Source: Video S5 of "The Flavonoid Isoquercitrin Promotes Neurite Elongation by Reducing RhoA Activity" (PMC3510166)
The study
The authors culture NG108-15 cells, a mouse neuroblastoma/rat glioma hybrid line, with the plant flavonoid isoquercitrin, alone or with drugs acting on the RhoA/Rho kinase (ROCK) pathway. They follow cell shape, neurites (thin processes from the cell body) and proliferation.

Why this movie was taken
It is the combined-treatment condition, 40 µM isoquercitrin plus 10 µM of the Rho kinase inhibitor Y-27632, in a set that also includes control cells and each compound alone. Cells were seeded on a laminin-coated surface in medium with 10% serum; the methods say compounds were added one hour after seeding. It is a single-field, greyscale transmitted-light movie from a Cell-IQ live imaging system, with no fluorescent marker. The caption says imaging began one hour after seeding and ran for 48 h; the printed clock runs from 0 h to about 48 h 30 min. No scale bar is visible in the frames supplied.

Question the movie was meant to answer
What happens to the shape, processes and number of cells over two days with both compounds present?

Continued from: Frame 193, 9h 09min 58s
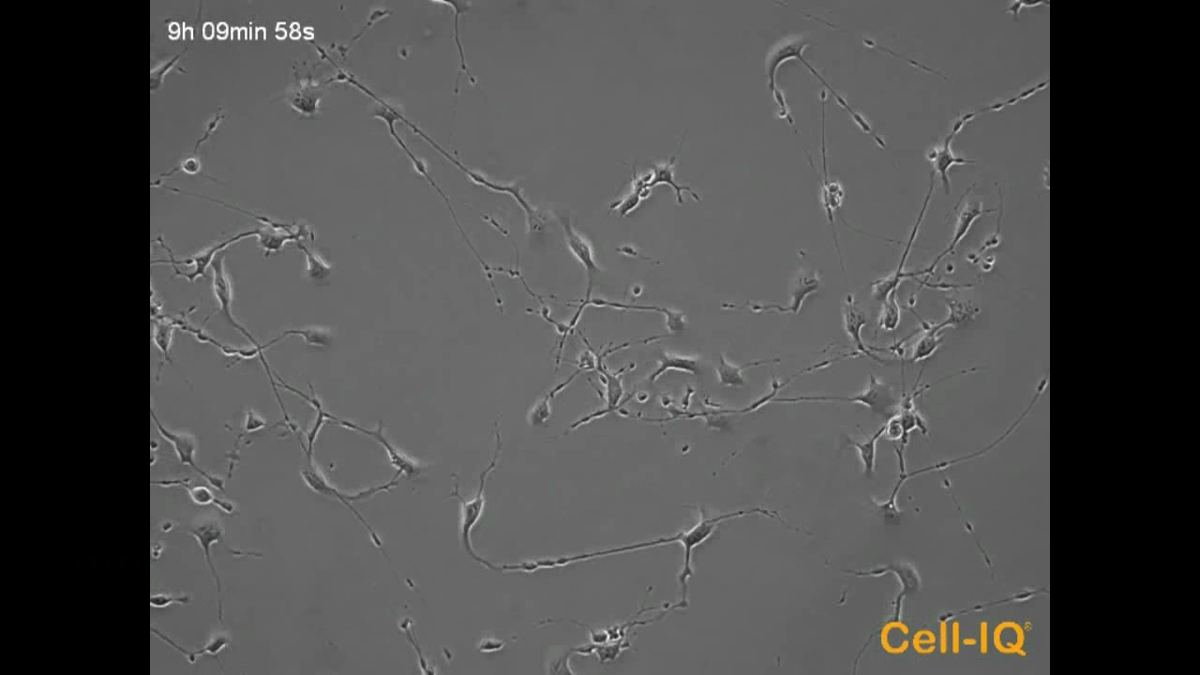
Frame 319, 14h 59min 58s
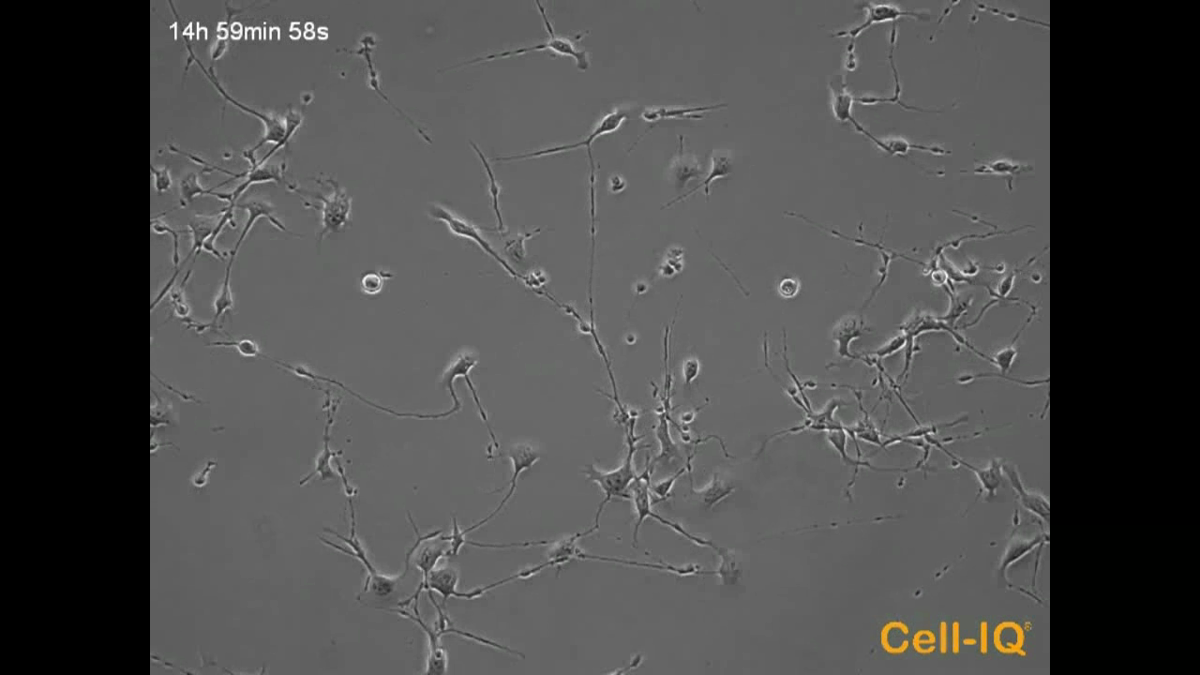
The cells keep migrating and regrouping: bodies have gathered into new clusters at centre-bottom, lower left and right, joined by long processes, leaving open substrate between them. One body of the stretched pair turns back toward its partner, trailing a long strand. Laminin-based protrusion evidently still moves bodies under ROCK inhibition, while tails detach poorly. From about 13h a cell above the centre keeps a slender arm down toward the central cluster as its body edges away; microtubules probably support it, so anchored arms may outlast the earlier short-lived ones.

Division continues. In the lower right, a cell that rounds from about 10h30 cleaves into two touching spheres by 11h20, and both flatten by 11h40. On the left, a spread cell rounds up by 13h20, stays spherical for about half an hour, and is a pair of smaller spheres at 14h, which then flatten.

Not every rounded cell follows that course. Right of centre, a cell rounds up with two processes still attached at about 10h, loses them by about 10h40, and is a bare sphere through to 15h. Five hours without cleavage, when neighbours divide within about an hour of rounding, makes ordinary mitosis unlikely; mitotic arrest, detachment or death all fit. A second sphere has appeared left of centre since about 14h40 and is too recent to judge, and a nearby lobed cluster may be a dying cell.

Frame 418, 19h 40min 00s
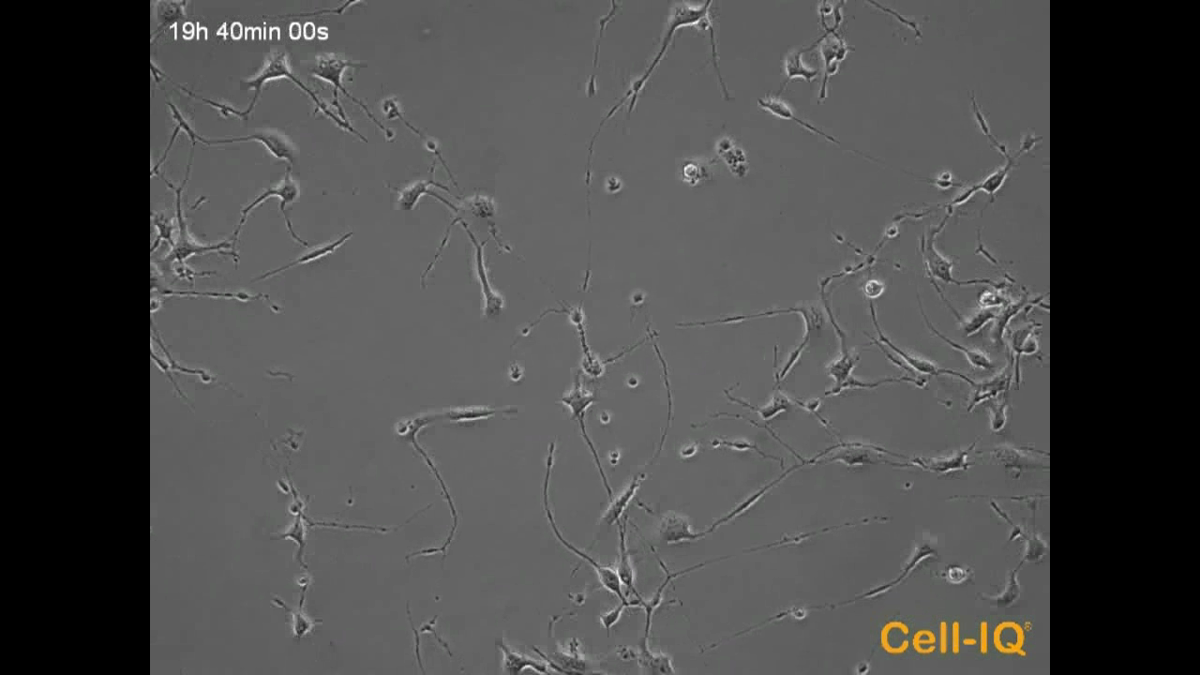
The cells are dividing while they disperse, so the network gains members as well as length. The sphere left of centre at 15h cleaves by 15h50, and its two daughters spread and separate on a connecting process by 16h40. At lower left, a process-bearing cell rounds at 15h40, becomes two spheres at 16h20 and two linked, spread cells by 16h40. Left of centre, another cell rounds from about 16h50, shows two halves by 18h30, and by 18h50 two facing, crescent-shaped cells lie beside the flat neighbour that was already there, so this is a division rather than simple re-spreading. A large sphere at lower centre shows a dark central bar from about 18h10 to 18h50, probably a metaphase plate, but is lost near the lower edge after 19h20.

A branch point below the right-hand network persists while spread bodies shift along the strands meeting there; several anchored arms probably brace one another against residual contractility. A lone arm is less secure: the slender one above the centre parts near its upper end at about 17h. Its severed shaft stays on the substrate, and by 19h a new process from the cell above has grown down to meet it.

The right-hand sphere, bare since about 10h40, is still round and has been displaced; arrest or death fits better than normal mitosis. Above it, a flat cell has probably become the bright, lobed body there, suggesting blebbing death.

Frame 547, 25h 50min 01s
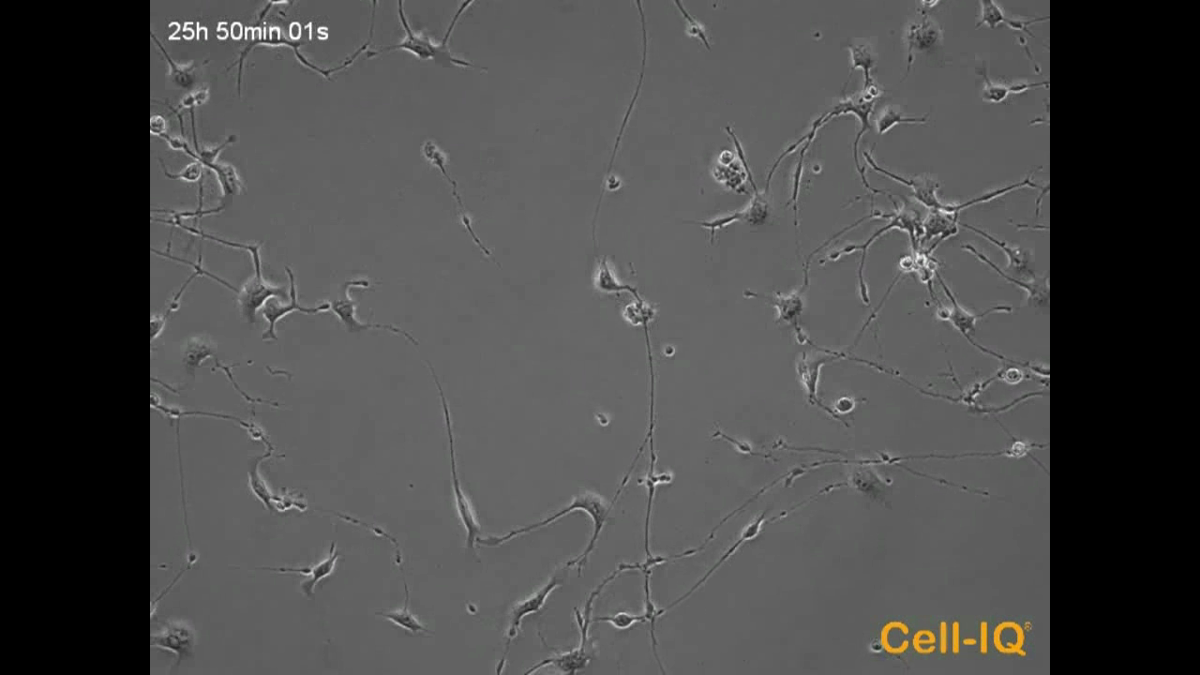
The cells keep moving apart faster than they can retrieve their tails, so links become very long. Left of centre, two briefly linked bodies separate from about 21h40, one travelling toward the lower centre, until a hair-thin strand joins them. A spindle cell also leaves the lower cluster and reaches the centre by 25h50, apparently trailing the long, straight strand behind it. With ROCK blocked, weak rear contraction probably leaves tails attached while microtubules keep them from collapsing.

Cells still divide. Beside that spindle cell, a three-armed cell rounds at 21h30, drawing most of its arms into stubs, cleaves at 22h10, and two daughters have spread by 22h40 and drift apart. Near the upper-right network, a spread cell rounds by 23h, elongates into a capsule at 23h30 and is a doublet at 23h40. That sequence fits anaphase and cleavage, although the daughters then merge into a crowded group.

Other cells are failing. A small lobed body already present in the centre at 19h40 is pressed by a living cell around 21h and is larger, with more bright lobes, by 22h; it does not re-spread, suggesting blebbing death or debris gathered together. At right, the long-lived sphere has apparently joined the lobed body by 22h40, and the clump then sits at a hub of living cells, probably carried by their processes. This further weakens mitosis for that sphere.

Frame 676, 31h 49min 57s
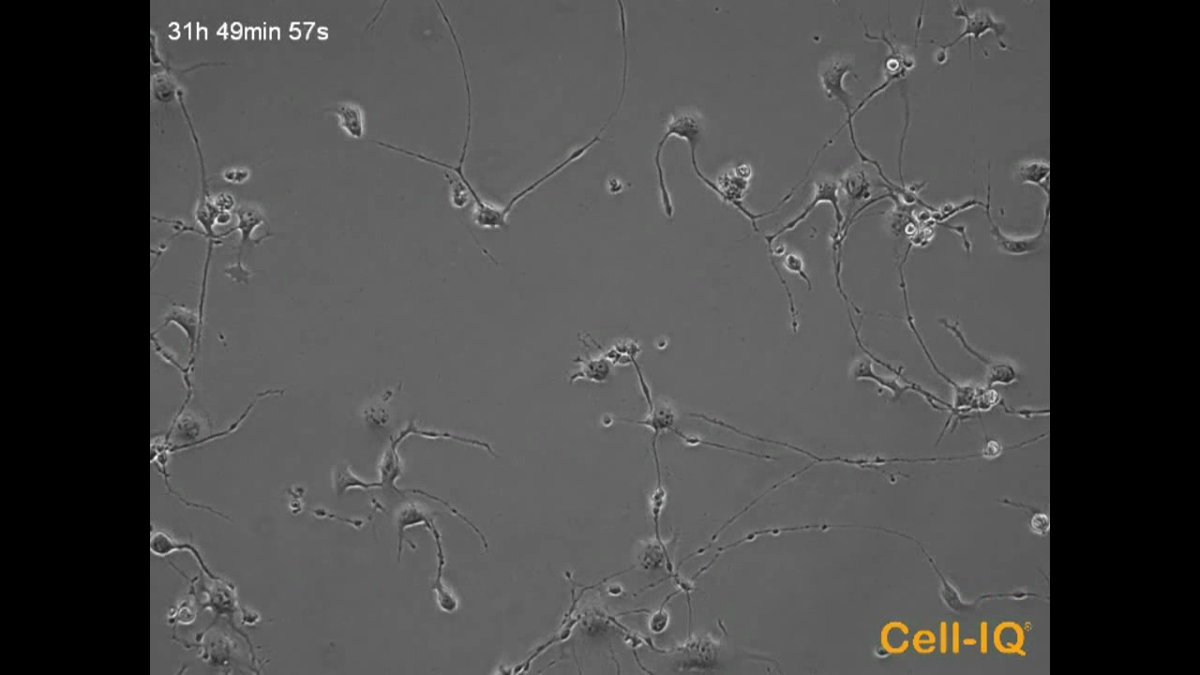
The cells are still using old processes as tracks and still stretching tails behind them. A flat body right of the lower centre apparently glides along the near-horizontal strand from about 27h40 and by now sits where it meets the vertical one. Both strands last the whole interval, so cables anchored at several points remain the most durable. Elsewhere, the hair-thin link left of centre lengthens behind its departing cell, then vanishes between about 29h50 and 30h50, presumably broken or detached once stretched too far.

At upper left, a cell crawls down from the top edge on a long tail. By 29h50 it has sent an arm to the neighbouring hanging strand, whose lower part is then lost. That strand now appears continuous with the arm.

The lobed bodies at centre and upper right have not re-spread in six hours, which supports death. A rounded cell below the right-hand network, however, apparently flattens by 26h50 without a visible daughter, so rounding alone is not failure. No division is resolved.

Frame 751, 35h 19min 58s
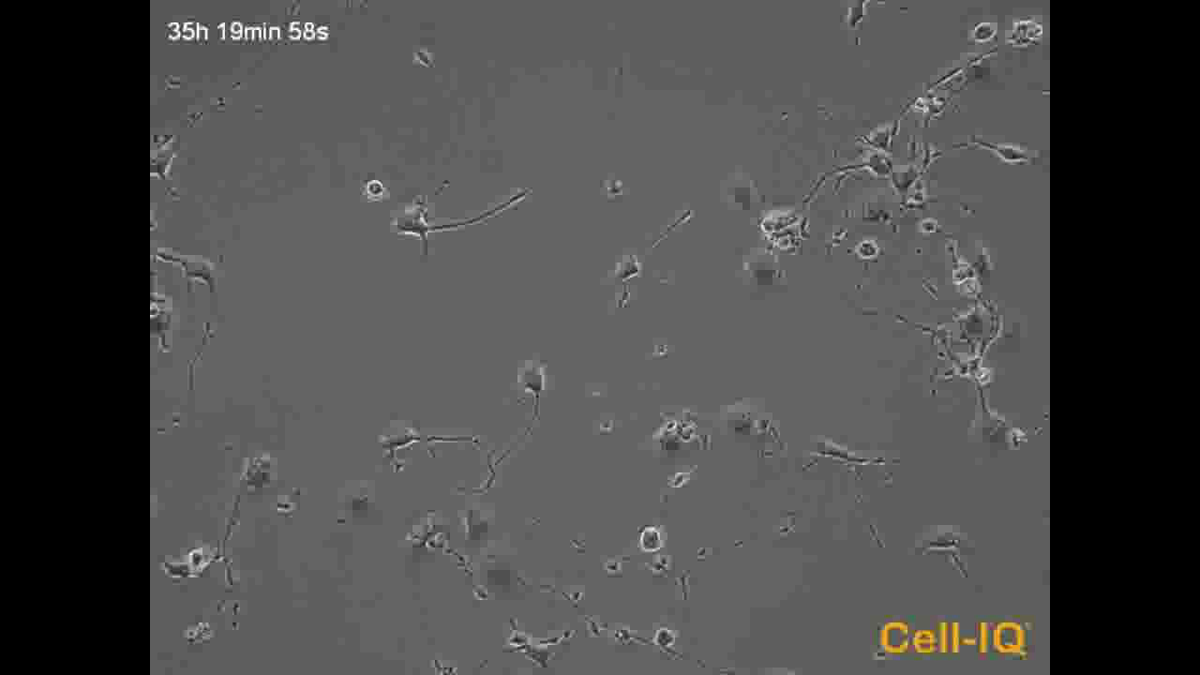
The cells are still carrying their bodies along existing processes, and traffic on these tracks runs both ways. The flat body that had reached the vertical strand moves back along the near-horizontal one until about 34h40, while the dead lobed body slides down to where it had been. The right-hand lobed clump also shifts along its network. Neither has re-spread, so both are probably cargo, dragged by living neighbours' processes.

Low rear contractility probably still leaves tails behind: a cell that enters from the top leaves the right-hand network on a lengthening link, and another climbs out of the lower-left group trailing a long process. By contrast, the upper-left cell loses its link by about 33h, then becomes rounded and lobed, suggesting failing adhesion or death.

A body at the lower end of the vertical strand rounds by 34h40 and remains spherical; mitosis is possible, but no daughters are visible. Compression erases fine detail in the current frame, so missing strands do not show neurite collapse.

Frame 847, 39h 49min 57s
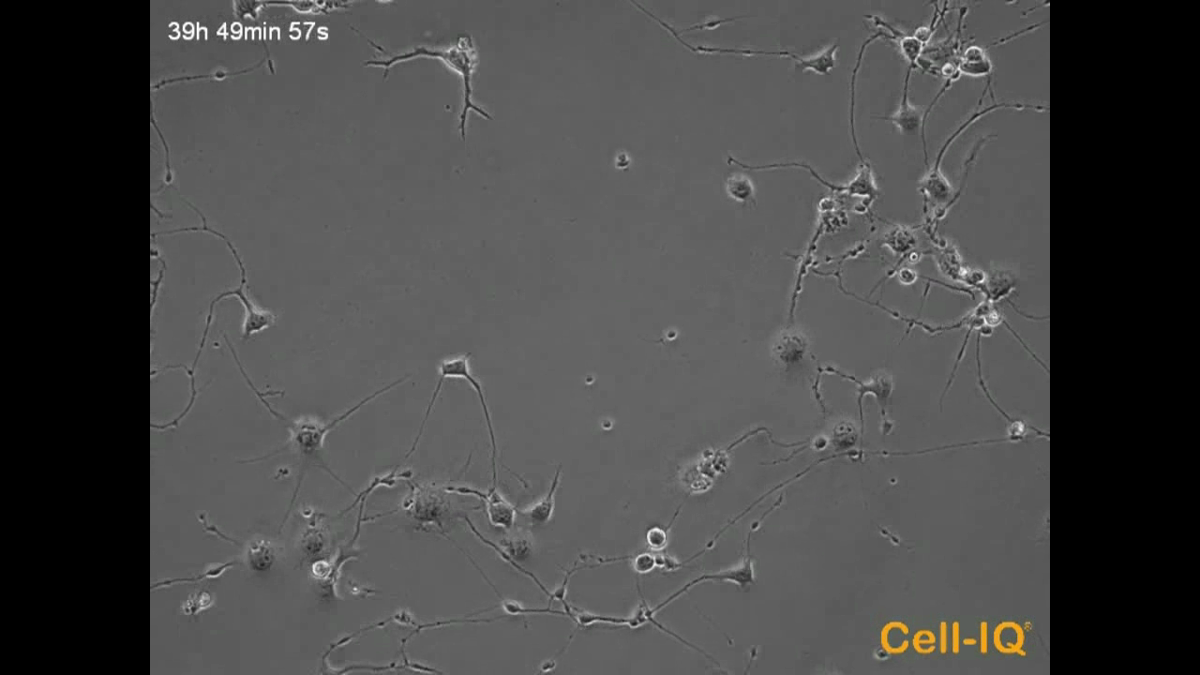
The cells are still leaving groups with their tails attached, and each departure makes a new link. A disc-shaped cell crawls out of the right-hand network, drawing a beaded strand behind it quickly until about 38h, then nearly stops. Left of centre, a body climbs out of its cluster after about 38h20 on two lengthening legs. Low ROCK–myosin tension probably leaves these rears poorly retracted.

Links still fail under load: the strand running left from the network bends upward by about 38h20, apparently pulled, and has lost its far end by now.

The sphere at lower centre has stayed round for five hours, making normal mitosis very unlikely. A second sphere reaches it from the chain below, so this pair is not a division. The upper-left cell that had become lobed is now a small refractile sphere and does not re-spread. Its strand-anchored neighbour touches it by about 36h and carries it upward while building two thick, branched arms by about 38h30. The failed cell, probably dead, has become cargo on a living one.

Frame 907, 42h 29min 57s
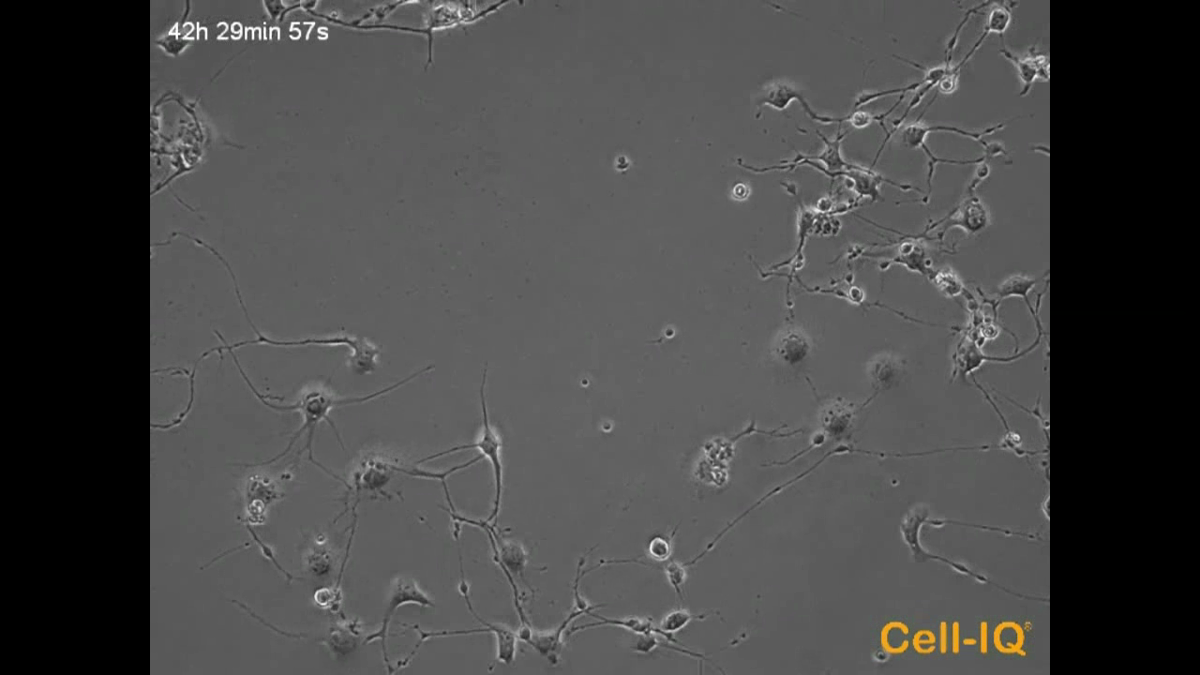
The cells now show two behaviours: travelling while leaving tails behind, and settling into flat discs with few or no processes. A crescent-fronted cell enters from the right edge at about 41h10 and crosses the open substrate on two long, straight tails. Left of centre, another body moves inward as its trailing process lengthens. Both fit a working front with a poorly retracted rear under ROCK inhibition.

By contrast, a cell below the right-hand network loses most of its arms by about 41h10 and becomes a flat disc. The nearby stalled disc-shaped cell stays put as the strand behind it thins and its end pulls back. A third flat disc, left of the network near the end of a broken strand, shrinks into a small refractile sphere at about 40h10 and stays round. Flattening without polarity probably reflects lost microtubule-supported arms, and in this third cell it precedes failure.

The two-legged cell reverses toward its group and grows a new upward arm, so its departure was temporary. At lower centre, one sphere remains round after nearly eight hours, while its neighbour appears to have re-spread. The upper-right network fills as cells move down from above; no division is resolved.

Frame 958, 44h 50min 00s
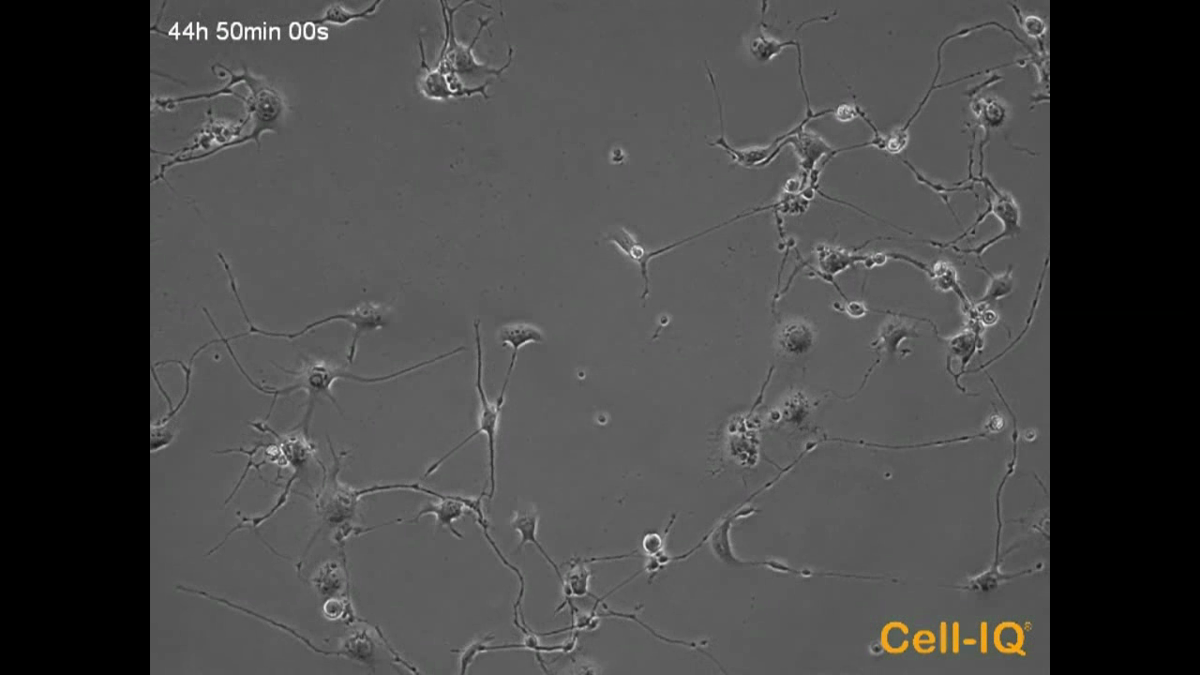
The cells are again launching emigrants on anchored tails, and some now pick up passengers. A fan-shaped cell leaves the right-hand network, meets an isolated refractile sphere by about 43h20, and has carried it across open substrate by 43h50. It then slows and forks, its link still tied to the lobed clump. The sphere presumably sticks to its surface, as cargo rather than a daughter.

The crescent-fronted cell speeds up toward the diagonal strand and loses most of its upper tail after 44h30. Releasing one anchor did not start the acceleration, but shows that rear detachment still occurs under ROCK inhibition. At right, another body crawls down on a lengthening link, and left of centre a fan climbs past the multi-armed cell.

One flat disc below the network rebuilds a curved front and tail, flattens, then does so again, so my suggestion of early decline was too strong for that cell. Its neighbour stays flat. The lower-centre sphere remains round after ten hours; no division is resolved.

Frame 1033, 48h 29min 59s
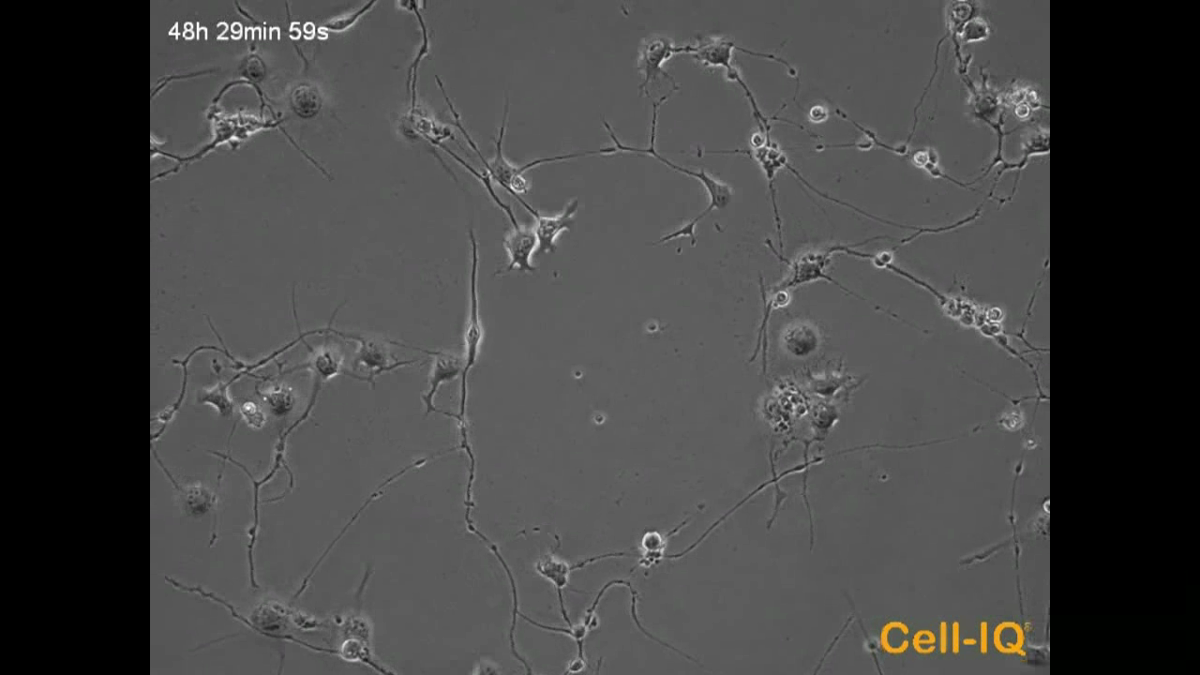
The cells end the movie still migrating, and two groups have become joined because travelling cells met and then parted. The passenger-carrying cell first returns to the right-hand network by 46h10, so its departure was temporary. It then meets an emigrant from the upper-central group by about 47h20. By 48h a cell bearing a sphere, probably the same pair, heads toward that group, drawing out a link that becomes a branched bridge by now. Poor rear retraction under ROCK inhibition probably lets brief contacts become long connections.

Tails still fail: the climbing fan turns left on a hair-thin link, lost by about 47h20, and apparently joins the left-hand group. Its former multi-armed partner becomes a spindle along the vertical strand.

One flat disc remains processless, while its neighbour reaches the lobed clump. The lower-centre sphere is still round after nearly 14 hours. No division is resolved in these last hours, in contrast to the repeated cleavages of the first day, so proliferation has probably slowed while long processes and motility persist. Migration across the edges and overlapping cells still prevent an exact count.

